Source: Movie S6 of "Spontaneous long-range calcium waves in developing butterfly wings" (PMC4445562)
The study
The authors expose the hindwing of living blue pansy butterfly pupae (Junonia orithya) soon after pupation, load it with a calcium dye, and film calcium in the wing epithelium. They ask whether calcium signals could take part in the development of scales and colour patterns.

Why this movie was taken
Physical damage is known to induce small extra eyespots in this species. Here an otherwise untreated hindwing was pricked with a fine insect pin in a background area of the basal region, making a hole about 100–300 µm across, after the dye was washed out. The dye is Fluo-4 AM or Fluo-8 AM (which one is not stated for this movie); it brightens when intracellular calcium rises. Single confocal view in pseudocolour, from dark blue (low) to red (high). The damaged site is not marked in the frames. The printed clock runs from 0 to 33 min; the time between damage and the first frame is not given. Scale bar 200 µm.

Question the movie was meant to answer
How does the calcium signal behave over time in the wing tissue after physical damage, and where?

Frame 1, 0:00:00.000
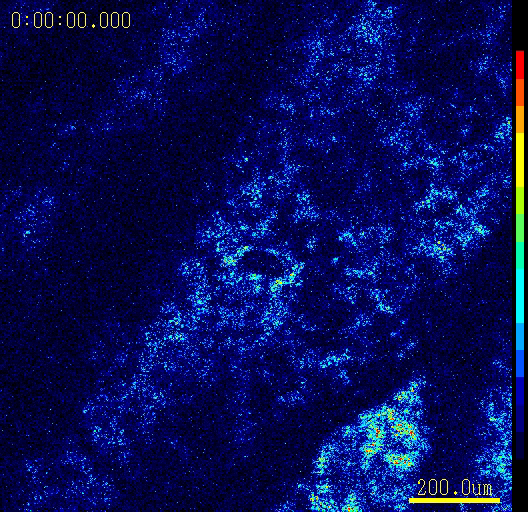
The pupal hindwing is a thin sac of two epithelial sheets with haemolymph, tracheae and haemocytes between them. Soon after pupation its cells are still choosing fates, including scale precursors, and they read positional signals that set the colour pattern. Resting cells keep cytosolic calcium low by pumping it into the ER and out across the plasma membrane. In other epithelia, such as the fly wing disc and pupal notum, wounding lets calcium in through torn membranes, then triggers release from ER stores in neighbours through gap junctions or extracellular signals. Because pricking can induce a small ectopic eyespot here, the experiment asks whether damage also sets up a calcium signal that is lasting or travelling enough to instruct cells.

The wing is already wounded, so this is not a resting baseline. Most of the epithelium reports low Fluo signal in uneven patches. A dark oval gap, roughly 100 by 50 µm, is rimmed by cells with moderately raised signal; this is probably the puncture, its edge cells holding elevated calcium or extra dye, though the site is unmarked. The strongest signal comes from a separate tissue patch about 400 µm away. That could be high calcium, but heavier dye loading or tissue lying better in the focal plane would look the same with this single-wavelength dye.

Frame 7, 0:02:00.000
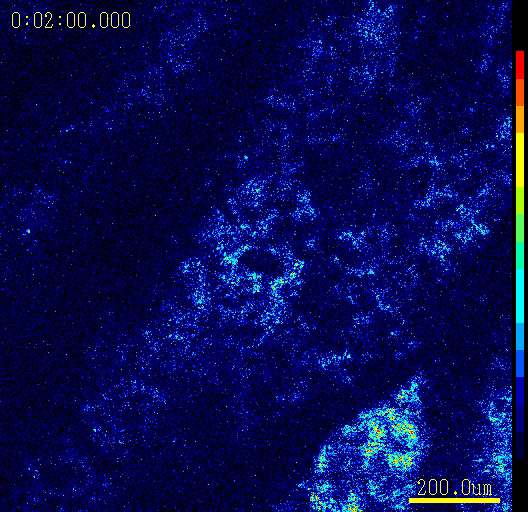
Calcium appears to be falling in the wider epithelium while cells around the gap keep theirs raised. Over two minutes the Fluo signal fades gradually in the cell groups a few hundred micrometres from the gap and along the band of tissue stretching away from it. The rim dims little, so it now stands out more clearly, and the separate bright patch barely changes. The fade has no moving front, so no wave crosses the tissue in this interval.

One reading is that distant cells are finishing a transient that began before filming, with ER and plasma-membrane pumps clearing their calcium, while rim cells still have leaky membranes or continued store release. In other epithelia, wound calcium also recedes toward the margin within minutes. Bleaching alone should have dimmed the bright patch proportionally too, but a slight focus shift in this uneven sheet could mimic the pattern. The gap itself does not visibly close.

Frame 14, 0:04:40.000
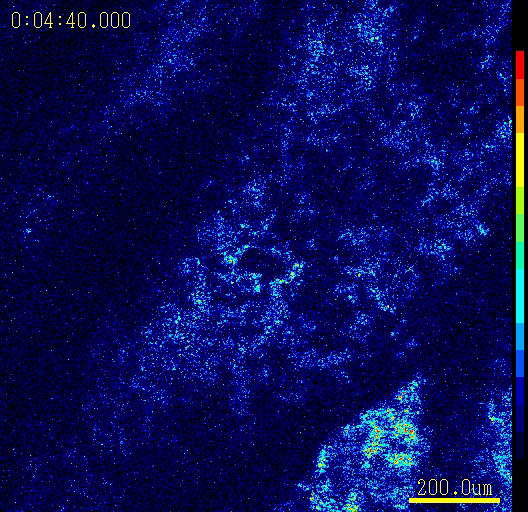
Calcium is rising again in cells away from the gap, so the epithelium is not simply settling to rest after the injury. The fade continues until about 3:40. From 4:00, the Fluo signal climbs in cells roughly 100–300 µm to one side of the gap and in a separate region about 500 µm away on the opposite side. By 4:40 that far region has broadened into tissue that was dim 20 seconds earlier, which suggests spread from cell to cell at several micrometres per second, though two or three frames are too few to confirm a front.

The rim cells do not brighten first, and even dim slightly, so this rise does not visibly start at the wound edge. Renewed ER store release, relayed by gap junctions or an extracellular signal, is a plausible cause. The reversal rules out bleaching as the whole explanation of the earlier fade and weakens my reading of a single transient ending. The steady bright patch and the staggered timing argue against a simple focus shift.

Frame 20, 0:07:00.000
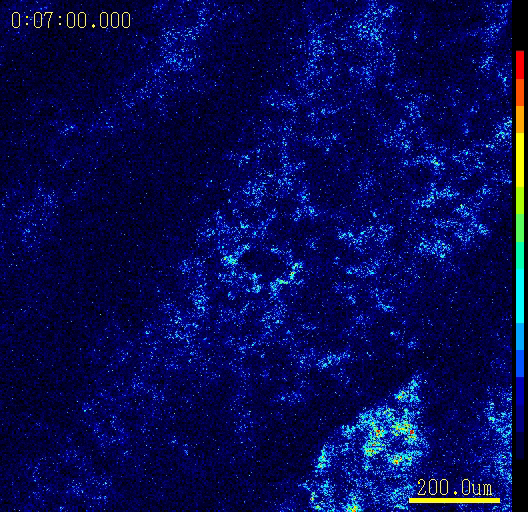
The raised calcium now behaves like a slow travelling wave: cells farther along switch on while those behind recover. From 4:40 to 5:40, the rise moves out of the far region into a broad patch of cells about 400 µm from the gap on a third side, and into tissue between the far region and the gap. On the first side, it shifts outward, reaching cells some 500 µm away by about 5:40–6:20 as nearer cells dim. A strip of epithelium across a dark band, about 450 µm from the gap, also passes a rise along its length between about 4:20 and 6:00. The fronts move at roughly 4–6 µm/s, and this ordered shift supports the spread I suspected earlier.

Passive calcium diffusion would be too slow and would fade over this distance, so each cell probably renews the signal by ER release, through gap junctions or a secreted messenger, then pumps its calcium back. A gradual tilt of the sheet could mimic part of this, but not fronts running in opposite directions at once.

The rim cells stay brighter than their neighbours, and part of the rise approaches them from the far region. The wound edge therefore looks like a persistent local signal, not this wave's visible source.

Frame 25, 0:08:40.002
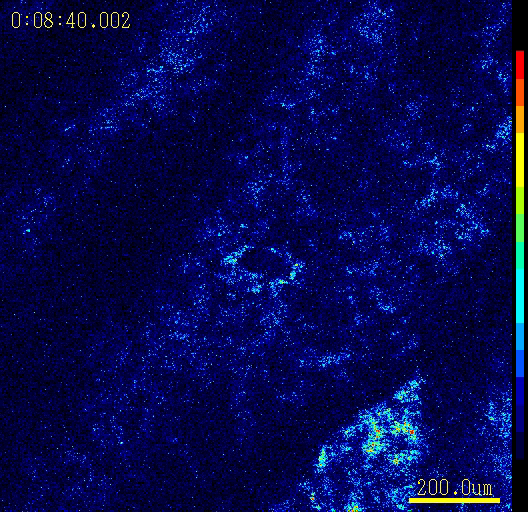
The far strip, across the dark band about 450 µm from the gap, relays a second calcium transient only about three minutes after its first, while most cells around the wound recover. Fluo signal climbs again at one end of the strip from about 7:00–7:20 and advances along it, reaching its middle by 8:00 and roughly 300 µm along by 8:40. That is about 3 µm/s, half the speed of the strip's previous transient. Slower conduction would fit cells that have not fully refilled their ER stores or recovered their release channels, though the estimate rests on few frames.

This rise runs along the strip rather than entering from its wound-facing side, and no new rise precedes it around the gap. The strip's end cells therefore probably fired on their own or were triggered from tissue out of view. The dark band may be a wing vein, or poorly loaded or out-of-focus tissue whose cells could carry the signal unseen.

Meanwhile, cells between the wound and the far regions dim gradually, probably as pumps clear their calcium. The rim shows no matching rise or recovery, which strengthens the case for two separate behaviours: a steady signal at the probable wound edge, and passing transients elsewhere.

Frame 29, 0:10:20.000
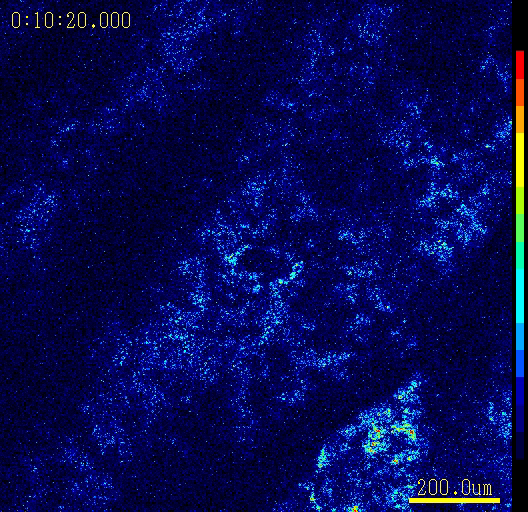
A second calcium rise is now sweeping the epithelium on one side of the gap, roughly five minutes after the rise that began near 4:00, so these cells are probably repeating a cycle. Fluo signal climbs from about 9:00–9:20 in cells just outside the rim to about 200 µm away, then reaches cells 400–500 µm out by 10:20, at about 5 µm/s. The rise also curls around the gap, so cells beside its far margin brighten about a minute after those on the starting side. The broad patch some 400 µm away on the third side brightens too, from its outer edge inward, before the wound-centred rise could have reached it, and the transient in the far strip reaches its other end while cells behind dim.

Repetition would fit ER stores that refill and release receptors that recover between rounds; two rises cannot establish a rhythm. Cells close to the wound are among the first to respond this time, which weakens my earlier separation of wound and wave. Still, the rim itself shows no clear surge and the patch has its own start, so the wound is not shown to be the pacemaker.

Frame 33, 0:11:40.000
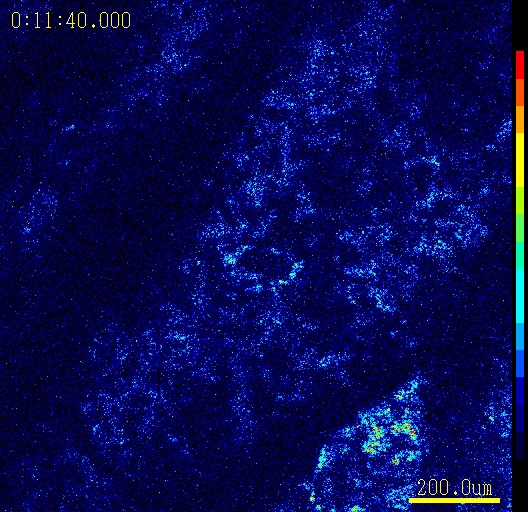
The second calcium rise spreads outward around the gap and meets another wave coming the other way, as expected of a sheet with more than one place of origin. On the side where it began, cells within about 250 µm of the gap dim while Fluo signal persists in cells about 450 µm out. Having curled around the gap, the rise now runs out along the tissue toward the far region opposite: cells about 100 µm from the gap climb near 10:10, and those about 450 µm out by 11:40, at close to 5 µm/s. That reverses the direction the first wave took there.

On the third side, a column of cells about 230 µm from the gap brightens outward from about 10:20, while the rise in the broad patch moves inward from its outer edge. The two fronts meet some 300 µm from the gap by about 11:00, and neither visibly continues through the other. Mutual extinction would fit an excitable relay, because each front runs into cells whose release channels have just fired and are temporarily unresponsive.

Waves moving both away from and toward the gap argue against the wound as the sole pacemaker. The rim stays brighter than its neighbours without joining visibly.

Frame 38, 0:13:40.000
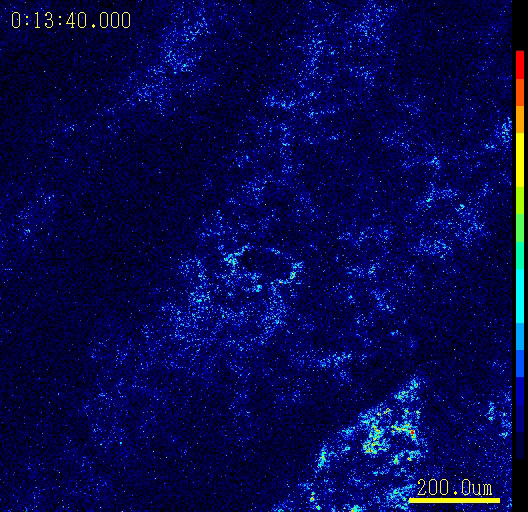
A third calcium rise is beginning beside the gap, on the same side where the second rise first appeared. Until about 13:00 the epithelium mostly recovers, as Fluo signal falls in the patch 350–450 µm away, in the far region opposite and in the cells reached last by the second rise. Then, between 13:00 and 13:40, cells from just outside the rim to about 200 µm away brighten together, roughly four minutes after their previous rise at 9:20. Recurrence at this interval fits ER stores refilling and release channels regaining sensitivity.

Two starts from the same place suggest that cells near the wound are unusually excitable, perhaps because the rim's sustained calcium or a leaked messenger lowers their threshold. They are not clearly the only source: the far strip also brightens again by 13:40, too soon for this new rise to have reached it at 3 µm/s, so that could be a delayed arrival of the second wave or a separate focus. The rim stays raised without a visible surge.

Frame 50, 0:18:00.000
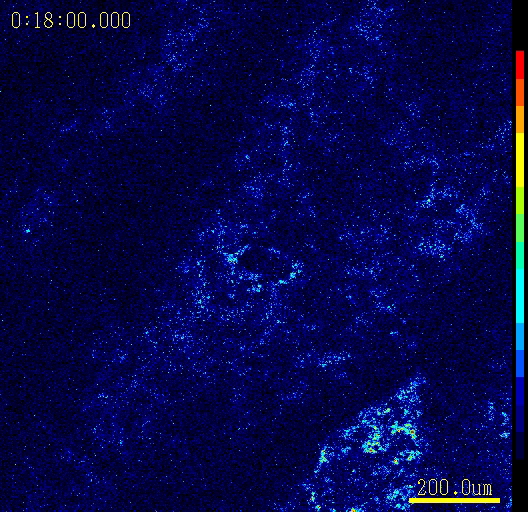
The third calcium rise crosses the epithelium and then dies down, following much the same pattern as the second. On the side where it began, Fluo signal shifts from cells within about 250 µm of the gap at 14:20 to cells nearly 500 µm away by 15:40, about 3 µm/s. The broad patch on the third side is again entered from its outer edge, near 14:00, and its rise moves inward. Cells on the gap's side of that patch climb near 15:00, and the two rises meet between them by about 15:50. Beside the gap, toward the far region, cells brighten late and outward, from about 15:00 to 16:00. The far strip also repeats its own lengthwise sequence.

Three rounds strengthen the case for an excitable sheet in which ER release relays the signal, with waves entering from the field's outer tissue as well as starting beside the gap. Where two fronts meet, both end, as they would in cells that have just fired. By 17:20 most cells are dim, presumably as their pumps clear calcium. Faint brightening close to the gap by 18:00, over four minutes after the last start, may begin another round, but is close to noise. The rim remains brighter than its neighbours but is fading steadily, with no step that matches the waves.

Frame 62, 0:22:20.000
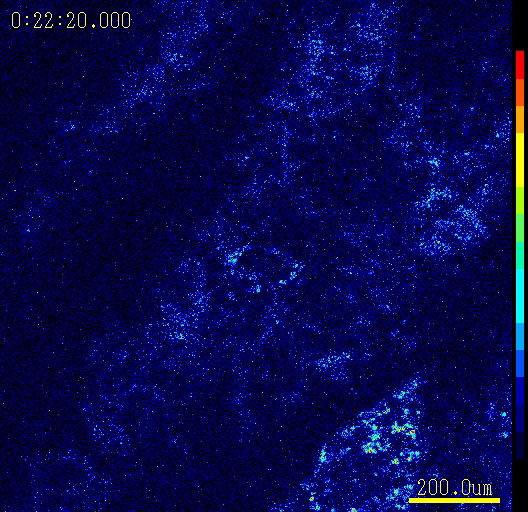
The fourth calcium rise is the most wound-centred so far: it begins in cells beside the gap and spreads outward around most of its margin. The faint brightening at 18:00 was real. By 18:40 Fluo signal is raised in cells about 100–200 µm out on several sides, then the ring opens. On the usual side it moves to about 500 µm by 21:00, at roughly 2.4 µm/s. On the opposite side it can be followed, more faintly, to cells about 400 µm away by 20:00.

From there the signal strengthens and spreads into the far region by 21:00 and into the broad patch, this time from the patch end nearest the far region, filling it by 22:20. One ring relayed through recovered cells could therefore account for much of the activity, although the weak link near 19:40 leaves room for a separate start. The patch last peaked over six minutes ago and had ample time to refill its stores. The far strip begins near 20:40, before the neighbouring far-region cells peak, so it probably has its own trigger.

By 22:20 some cells beside the gap may be rising again, but weakly. The rim keeps fading without a surge even as its neighbours fire, so its signal still looks distinct from these travelling rises.

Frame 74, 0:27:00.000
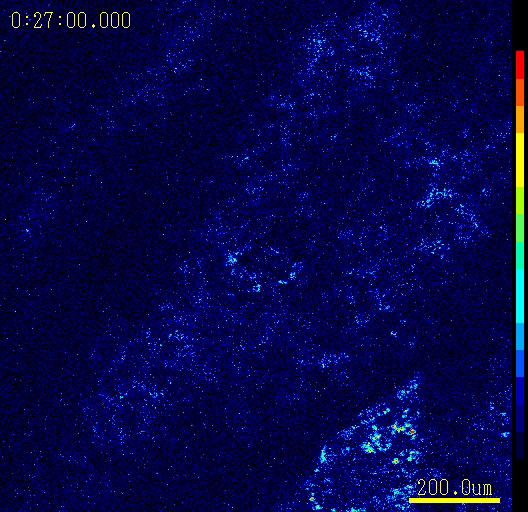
Calcium first converges on the tissue around the wound, then spreads outward again. The broad patch hands its rise inward: Fluo signal shifts to the patch's wound-facing end by 23:00, then to cells about 230 µm from the gap by 24:00, as the patch recovers. That is 2–3 µm/s, consistent with relayed ER release. Cells beside the gap on the side of the far region climb at nearly the same time, from about 23:00, so they may have been reached by another path or fired on their own. The far strip's transient reaches its other end.

From 24:20 a faint front leaves this tissue toward the far region, passing about 350 µm by 25:20 and arriving near 27:00, at about 2 µm/s; a branch reaches the broad patch's nearest end by 26:00. On the usual starting side, cells that brightened weakly near 23:00 do so again by 24:40, and this rise moves outward to about 380 µm by 27:00, also near 2 µm/s. Such a short interval does not fit a fixed refilling time; another front may have entered, or cells may be recovering unevenly.

The later rises look fainter and slower, which could mean less calcium release, although bleaching would also make them fainter. The rim is still brighter than its neighbours.

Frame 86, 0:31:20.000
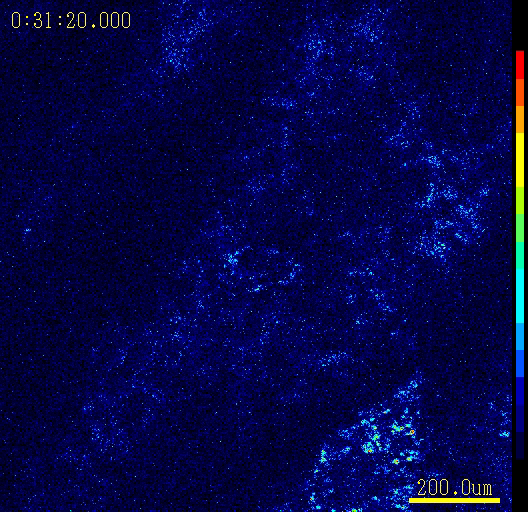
Calcium rises again leave the neighbourhood of the gap, now on three sides, so the wound-centred pattern first seen near 18:40 returns more widely. By 28:20 Fluo signal climbs in cells just outside the rim on two sides. One rise reaches the far region opposite by 30:40, at roughly 2–3 µm/s; on the usual starting side, another moves from about 220 µm at 29:00 to nearly 500 µm by 31:20, about 2 µm/s. On the third side, cells between gap and broad patch brighten with the patch's wound-facing end by 29:40, then the patch fills outward by 30:40.

Two of these routes ran inward in earlier rounds, so direction is not fixed in the tissue; the relay probably runs from whichever cells fire first into recovered neighbours. The previous front had already moved outward by 27:00, so it is unlikely to have triggered this round. However, a cell group about 230 µm from the gap brightens almost as early as the margin, so the wound edge need not be the only start.

From the far region the rise appears to continue into the near end of the far strip, which starts again by 31:20. The rim fades on without a clear surge.

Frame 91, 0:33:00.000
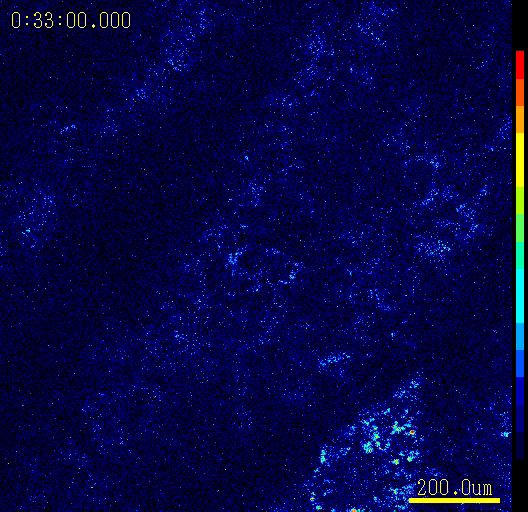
The far strip relays one more calcium transient along its length while the epithelium around the wound recovers. Fluo signal moves steadily from the end active at 31:20 to the strip's middle by about 31:40 and to its opposite end, some 500 µm along, by 32:40, as cells at the starting end dim. That is about 5 µm/s, within the range of its earlier transients, so a single front relayed cell to cell is enough to explain it.

The broad patch and the cells about 500 µm out on the usual starting side fade, presumably as pumps clear their calcium.

The rim is still brighter than its surroundings, but has lost almost half its initial signal, and the gap does not visibly close. Over 33 minutes the tissue therefore shows a slowly fading signal at the probable wound edge and recurrent waves that still cross distant cells. The rim never took part in the waves, so its cells may hold raised calcium, or may be damaged cells that simply retain dye. Without unwounded tissue for comparison, this movie cannot show that damage caused the waves or that either signal instructs colour pattern.

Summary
The pupal wing epithelium behaves as an excitable sheet: cells raise calcium, pass the rise to neighbours and recover. ER release relayed by gap junctions or a secreted messenger is the probable mechanism, but this movie does not test it; in the fly wing disc, comparable slow waves need the IP3 receptor, the ER calcium pump and the gap-junction protein Inx2 [PMC4980486]. Filming began after damage, and the Fluo signal first fell until about 3:40. Travelling rises then crossed the tissue at roughly 2–7 µm/s, the later ones near the gap mostly at 2–3 µm/s. On one side of the gap they began near 4:00, 9:10, 13:20 and 17:40, then less regularly, with another outward round at 27:40–31:20. The rise at 18:00–19:00 spread around most of the gap's margin. Other waves entered from outer tissue and met the outgoing ones (11:00, 15:50), and some ran toward the gap (4:20–5:40, 23:00–24:00). A far strip relayed five transients lengthwise. Cells rimming the gap, the probable puncture, stayed brighter than their neighbours but faded by almost half and did not take part in the waves.

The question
Partly. After damage, the signal takes two forms: a persistent, slowly declining elevation around the probable wound edge (0:00, 7:00, 22:20, 33:00), and recurrent slow waves reaching cells about 500 µm away (4:00–7:00, 9:20–11:40, 13:40–15:40, 18:00–22:20, 28:20–31:20). Waves often start beside the gap, sometimes as a near-ring, but also arrive from elsewhere. The movie cannot show that damage caused either form: the site is unmarked, and the first response and pre-wound baseline are missing. Another movie of this study, labelled as spontaneous waves in the basal region, shows a front of about 4 µm/s and one patch repeating every 4–6 minutes, so repetition and speed are not specific to damage. In later work on this species, cells at puncture sites oscillated at about 5–7 minute intervals, with spread limited to a few hundred micrometres [PMC11856899]. The fronts here are faint, so speeds and start times are approximate. Nothing here links calcium to scale or eyespot fate.

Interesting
1. Wave direction reverses along the same routes (4:20–5:40 versus 10:10–11:40 toward the far region; 23:00–24:00 versus 29:20–30:40 in the broad patch), and facing fronts end where they meet (11:00, 15:50). Competing pacemakers and refractory cells would explain both; confidence is moderate. Map activation times in wounded and intact wings, then block gap junctions or IP3 receptors.

2. The far strip carries five transients, always in the same direction (4:20–6:00, 7:00–10:20, 13:20–15:00, 20:40–23:00, 31:00–33:00). The last seems to enter from the far region, while others start without a visible source. It might be a preferred conduction path beside a wing vein, or just the visible part of a broader front. Confidence is high in the repetition, low in the anatomy. Combine calcium imaging with membrane and tracheal labels and z-stacks.

3. The wound rim and the brightest patch behave alike: neither joins the waves and both lose nearly half their signal, the patch mainly after 5:00 and while keeping a few bright puncta. Leaking cytosolic dye, dye trapped in organelles, damaged cells or clustered haemocytes could each explain this, so "sustained wound calcium" is unproven. The unpricked basal wing also dims and is left with bright puncta, so damage is not required. Confidence is high in the change, low in its cause. Test with a ratiometric or genetically encoded sensor, organelle and viability dyes, and a haemocyte marker.

